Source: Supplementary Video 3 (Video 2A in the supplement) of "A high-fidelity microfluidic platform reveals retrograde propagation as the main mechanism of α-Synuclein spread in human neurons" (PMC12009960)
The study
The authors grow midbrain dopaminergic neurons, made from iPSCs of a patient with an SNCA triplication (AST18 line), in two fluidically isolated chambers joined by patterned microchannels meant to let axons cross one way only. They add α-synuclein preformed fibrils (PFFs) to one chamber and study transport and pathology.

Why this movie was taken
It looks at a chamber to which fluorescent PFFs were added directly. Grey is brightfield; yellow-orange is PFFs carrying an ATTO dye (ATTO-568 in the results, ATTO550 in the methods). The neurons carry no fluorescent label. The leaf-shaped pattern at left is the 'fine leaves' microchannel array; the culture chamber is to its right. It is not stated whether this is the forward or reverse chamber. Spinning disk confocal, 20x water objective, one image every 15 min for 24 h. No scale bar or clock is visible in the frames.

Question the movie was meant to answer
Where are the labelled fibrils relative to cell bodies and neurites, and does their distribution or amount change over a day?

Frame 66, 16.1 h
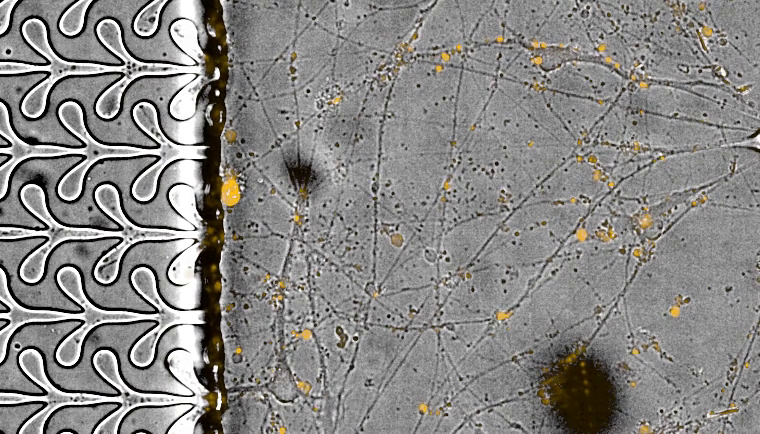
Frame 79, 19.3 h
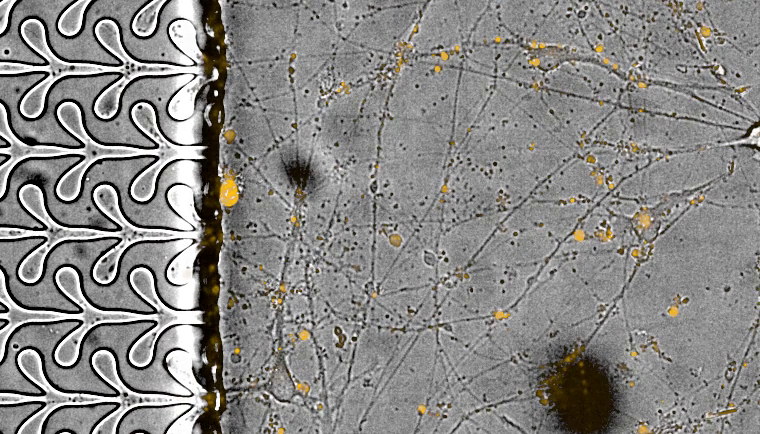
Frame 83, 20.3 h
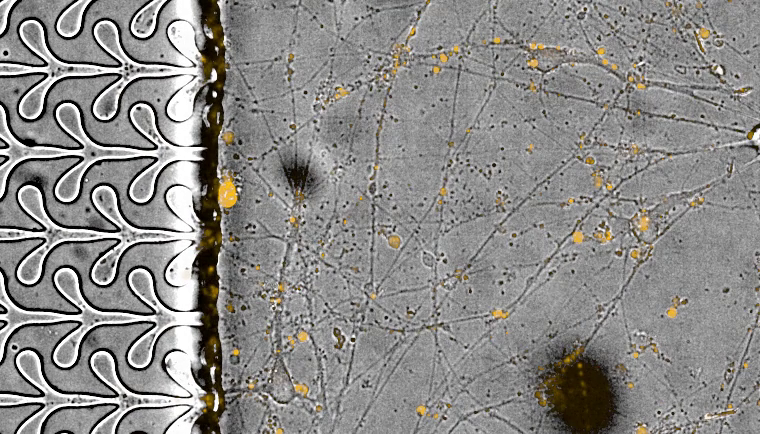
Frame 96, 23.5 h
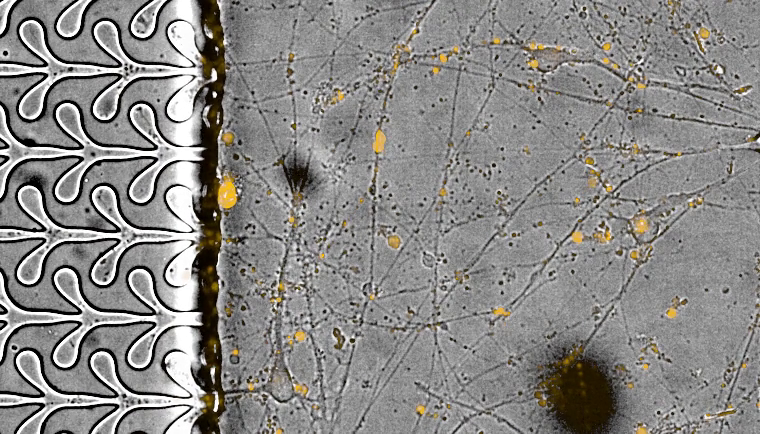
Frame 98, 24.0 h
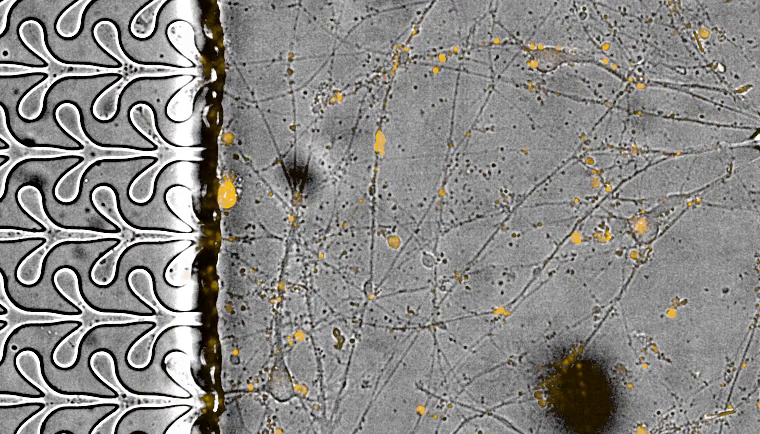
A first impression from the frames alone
A large spindle-shaped PFF deposit forms at a branch point and then stops growing. A small spot at 21.0 h lengthens back along the neurite by 21.3 h, brightens until about 23 h, then keeps its size to 24.0 h. It is the largest late local gain in the field, follows the neurite's long axis and sits next to the branch. Inference: fibril-carrying endolysosomes jam where cargo must choose a branch, or a swelling forms and fills. The dye marks only added fibrils, so seeded endogenous α-synuclein cannot explain it. A clump from the medium that lands and flattens is the main rival, because other clusters appeared abruptly at 1-2 h.

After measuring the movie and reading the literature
Late fibril deposit grows on one neurite
About 21 hours into filming, one bright clump of added α-synuclein fibrils appeared beside a nerve fibre, moved onto it, grew for about two hours and then held its size; the authors already mark it in Figure 2 and describe such growth in their Discussion.

The decisive tests are missing: nothing in this movie tells whether the label is inside the cell, and one deposit cannot test a link with branch points. What follows rests on one deposit in one field.

The neurons were given dye-labelled α-synuclein fibrils. About 21 h into the film a large bright deposit forms on a long neurite. It is real. The fluorescence-only version of the field shows no bright pixels there in frames 75-85 and about 200-224 from frame 93 on. It is the largest late gain in the chamber. After correction for common brightness changes it still rises about sevenfold on the clipped display scale, while both flanks stay level.

Its birth differs from the first description. The first large body, in frame 87, lies about 3-5 pixels to one side of the neurite's own puncta and is centred on the neurite two frames later. Dim puncta persist on the neurite beside it. Growth is uneven, but I withdraw the idea of discrete steps, because part of each step follows frame-wide brightness. The final mass is three to four times wider than the neurite core. The display saturates, so only the area plateau is supported, for about an hour.

The branch claim is weak. The deposit ends 16-20 pixels, roughly 8-10 µm, before the thin process leaves. The punctum nearest the exit did not grow, and transport direction is not resolved.

Two origins remain about equal. The path had loaded with puncta mostly over frames 71-82, which fits cargo gathering in a loaded neurite. The off-axis start, the lobed shape, the lack of any visible swelling and the unchanged flanks fit clumps attaching from outside. Speed does not decide: among 16 objects that became bright during the film, three of the other 15 grew faster and 12 slower.

The source paper already contains the finding. An open arrow in Fig. 2 points at this deposit, and the Discussion, citing this video, says late puncta gather in the same axon section, become stationary and grow wider than the neurite, read as transport and swelling. Fig. 3 and Supplementary Fig. 11 show moving puncta, not this site. Other papers support either lysosomal storage of fibrils or clusters held on the membrane. What is added is a time course for one deposit and a caution that its start beside the neurite leaves intracellular transport unproven. Interest is low.

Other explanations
1. External clump landing and spreading (about 45%). For: off-axis first body, lobed outline, no brightfield outline. Of 16 objects that were small at the start and bright at the end, this one went from 20% to 80% of its area in 5 frames; 3 of the other 15 were faster (1, 2 and 4 frames) and 12 slower (6-33 frames). A body at (575,235) rose almost at once. Against: growth over several frames does not fit one complete landing, though repeated landings, slow settling into the confocal plane or spreading under display saturation are possible.

2. Jam at a branch point (about 5%, part of the accumulation share). For: it lies above the exit of the thin process in the image. Against: a 16-20 px gap; the punctum nearest the exit did not grow (normalised 7.0k before, 7.0k during, 6.7k after); direction unknown; 1 case.

3. Focus or gain change: rejected for the main rise, which survives normalisation, though it adds to individual steps.

4. Seeded endogenous α-synuclein: unlikely, as the dye is on the added fibrils.

5. Crossing fibres rather than a true branch: not excluded; faint oblique fibres are already visible there.

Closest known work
Nearest: PMC12009960 (source, opened). Same deposit arrowed; same behaviour (stationary, wider than the neurite) described and read as transport plus swelling. Left as new: only a time course for one deposit, its off-axis start, and the untested branch idea.
PMC6372945 (opened passages): ATTO-550 fibrils in human iPSC neurons in microfluidic devices; puncta persist, about 80% with LAMP1/2 at 21 days. Supports lysosomal storage; differs in time scale, no growth of a single neurite deposit in passages read.
PMC4789229 (opened passages): labelled fibrils transported in mouse axons, somatic accumulation with Rab7/Lamp1; no neurite deposit in passages read.
PMC7091477 (opened passages): ATTO fibrils diffuse and cluster on neuronal membrane, 5-15% of spots endocytosed; supports a surface reading, different assay and time scale.
PMC9118757 (opened passages): strong fibril binding to neuronal membrane and endo-lysosomal transport measured; no branch-point jam in passages read.
PMC12808593 (opened passages): live imaging of labelled fibrils in neuron-microglia cultures at frame or cell level.
PMC13131547 (title and opening only): modelled mitochondrial jams and swelling; different cargo.

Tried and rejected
A check failed on a missing module and was rerun as a check. Three discrete growth steps, suggested by raw signal, were withdrawn after brightness normalisation. Focus, gain and drift as the cause of the main rise were rejected. Reading brightfield through the overlay from the blue channel was only partly possible. New growth of the thin process in brightfield was inconclusive: a dark line near the path deepens (122 to 103), but the overlay also darkens it and other fibres lie there. A moving front along the path was not clear: half-maximum frames mostly 71-82, out of order. Association of deposits with branch points was not scored: the 16 objects of a check were timed but not classified by position.

